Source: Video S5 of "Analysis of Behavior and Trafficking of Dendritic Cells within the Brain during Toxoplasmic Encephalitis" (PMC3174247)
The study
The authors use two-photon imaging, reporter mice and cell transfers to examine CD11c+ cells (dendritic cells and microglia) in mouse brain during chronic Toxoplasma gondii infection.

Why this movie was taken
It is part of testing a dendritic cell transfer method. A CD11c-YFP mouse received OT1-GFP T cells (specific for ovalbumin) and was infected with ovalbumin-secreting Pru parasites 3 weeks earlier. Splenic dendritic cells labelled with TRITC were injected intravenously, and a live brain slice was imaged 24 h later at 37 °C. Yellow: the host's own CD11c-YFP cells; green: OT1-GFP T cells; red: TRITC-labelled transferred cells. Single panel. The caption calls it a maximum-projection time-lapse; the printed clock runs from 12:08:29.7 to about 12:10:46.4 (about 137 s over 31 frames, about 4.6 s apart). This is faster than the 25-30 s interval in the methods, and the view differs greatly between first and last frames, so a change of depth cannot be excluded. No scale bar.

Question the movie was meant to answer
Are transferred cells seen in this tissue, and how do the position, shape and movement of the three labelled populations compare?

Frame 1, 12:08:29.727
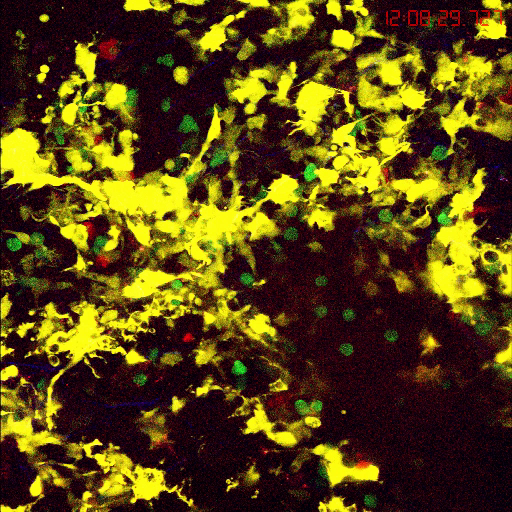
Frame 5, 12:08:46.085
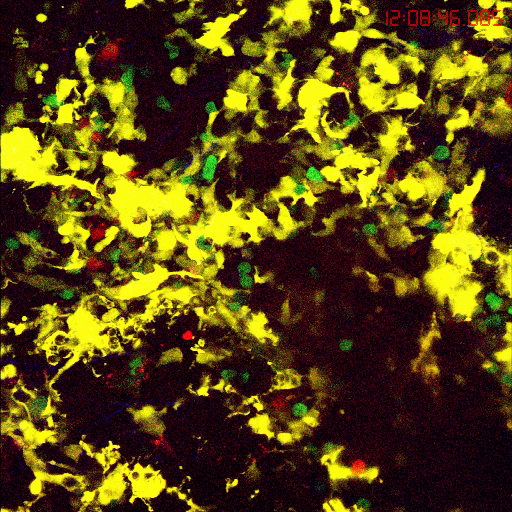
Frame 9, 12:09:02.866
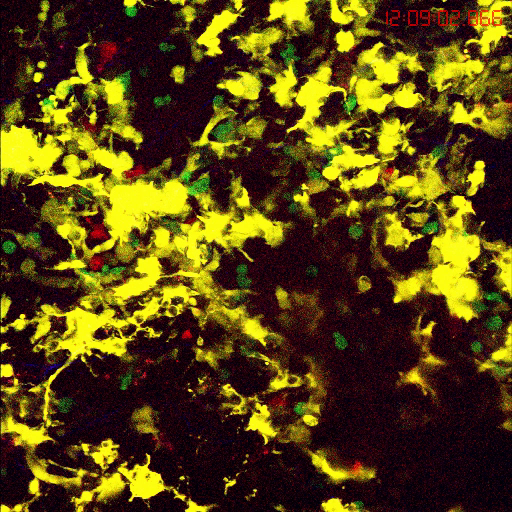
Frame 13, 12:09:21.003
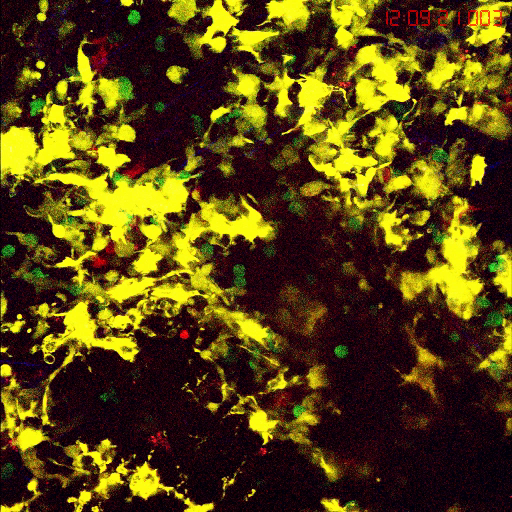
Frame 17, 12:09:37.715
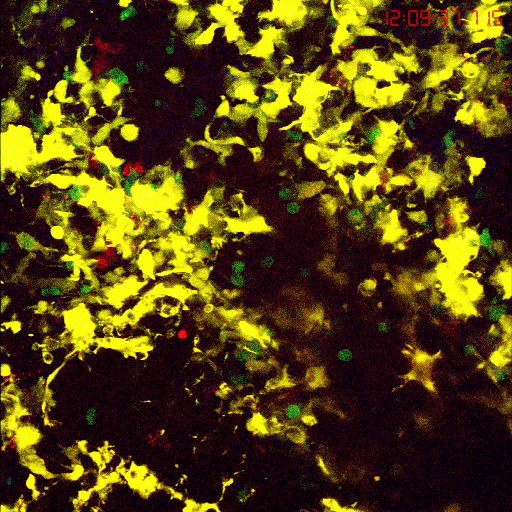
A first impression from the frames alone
The frames may be planes of one depth series rather than projected time points, and the interval grows. Seen: the printed clock averages about 4.1 s per frame over frames 1-5 but about 5.4 s over frames 29-31. Cell outlines are replaced progressively with no obvious repeating cycle. Inference: about six such intervals make the 25-30 s stated in the methods, so each frame could be one plane of the type normally combined into a volume; this match may be coincidental. The sequence would then hold three-dimensional contact information and almost no migration information, changing how the caption and movement comparison are read.

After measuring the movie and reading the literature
Cells really move; the printed clock is doubtful
The movie is not a simple scan down through still tissue, because small specks mostly stay in place while a few immune cells crawl several cell lengths, but they do so faster than expected if the printed clock is right, so that clock may run several times too slowly.

The clock metadata are unavailable, so the cause of the odd timing is untested. What the pixels can test is whether the frames are depths or times.

The first reader's arithmetic holds. The clock averages 4.56 s per frame, rising to about 5.2 s in the last third, and six steps make 27.4 s, inside the stated 25-30 s. No plane returns periodically, although a synthetic six-plane cycle is detected.

A single depth series of still tissue is not supported. Small isolated yellow bodies stay in place for at least 15 frames in 242 of 322 cases, against 33 of 322 when searched at a displaced position; simulated beads at a 1 um step manage 0 of 86. In simulated depth series larger bodies outlast smaller ones; here T cells leave sooner than specks. Five of 54 automatic T-cell tracks span more than two diameters, against at most 1 of 92 in any simulated static set. Two cells followed by hand crawl 28 and 36 um beside a stationary T cell and a YFP tube that stays put.

Some evidence leans the other way. Specks persist less than in S3 (432 of 450), brightness falls, several T cells grow and fade in place, and 13 of 21 T-cell area profiles fit spherical sections. Slow focal drift is therefore likely. Bead persistence alone would allow about 0.3 um per frame if each frame is one plane. Projection and single plane cannot be told apart.

Whether the clock is wrong is less certain. The two crawlers move at 61 and 43 um/min by the printed clock, above the paper's plotted maximum near 27, but at 10 and 7 um/min at 27.4 s. Red bodies exceed Figure 4E's 2.5 um/min in 69 of 85 tracks; divided by six, their median is 0.96. Against this, the median of 39 automatic T-cell tracks is 7.7 um/min by the printed clock, close to the paper's average of about 10, and 1.3 divided by six; only one exceeds 27. The tracker loses fast cells, which explains part of this but not necessarily all. Calibration against S3 gives 15-16 s, a three- to four-fold error. An independent paper reports 7.7 um/min for CD45+ cells in acutely infected brain, which fits either reading.

My inference is that stamps from consecutive planes may have been attached to consecutive stacks. The published velocities need not be affected, because Figure 4E fits a slower interval. This is at most a labelling fault in one video, and it leaves the movement itself real.

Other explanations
1. One depth series of still tissue, one plane per frame (first reader): about 5%. For: 31 planes at 1 um would make 30 um; monotonic turnover; several cells grow and vanish like sections; S5 small bodies persist less (242 of 322) than S3 small bodies (432 of 450) or S4 red bodies (44 of 44). Against: 1 um step predicts 0 of 86 beads lasting >=15 frames; wrong size order; crawlers of 28 and 36 um.
2. Genuine time-lapse with a correct 4.56 s clock: about 30%. For: the clock's literal reading; median T-cell speed 7.7 um/min. Against: crawlers at 43 and 61 um/min, red-body speeds, stated protocol.
3. Time-lapse plus slow focal sweep: likely as an addition. Green mean falls 71 to 55; T cells fade in place; S5 turnover exceeds S3's. If frames are single planes, beads limit a steady sweep to about 0.3 um per frame (about 9 um in all). Bleaching not separated.
4. Planes of repeating stacks shown in turn: no six-frame return; control detected.
5. Projection or one plane per time point: cannot tell.

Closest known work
PMC3174247 (source, opened): same recording, with stack protocol and velocities; clock mismatch not mentioned in passages read.
PMC9765297 (opened), nearest independent paper: two-photon imaging of Toxoplasma-infected mouse brain, uninfected CD45+ cells 7.70 +/- 1.71 um/min. Same organ and infection; in vivo, acute, mixed leukocytes. It matches both the crawlers at 27.4 s (7-10 um/min) and the automatic median at the printed clock (7.7), so it does not decide the clock.
PMC3543396 (not opened): movement artefacts in two-photon imaging.
PMC13686540 (not opened): absent timestamp metadata hinders reuse.
What remains new: only a possible clock fault in one supplementary video; no new biology.

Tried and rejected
Periodic return: none, control detected. Frame-lag versus lateral-shift isotropy: 2.3 px per frame at lag 1 falling to 0.7 at lag 10, no single depth step. Sphere fits to T-cell area: 13 of 21 fit (median 1.4 px per frame), a measurement in favour of sectioning, but selected short tracks that a cell crossing an optical section could also give. Background noise: uninformative, display offsets differ. First 8 px linking gate fragmented moving cells. Synthetic rods at 1 um step also shift: 55 of 96 span >1 diameter with 0 above 2, so the 1-diameter threshold was not used, and median displacement per frame alone (0.142 against 0.150 in S5) does not separate them. Bead persistence alone does not exclude a 0.3 um step.

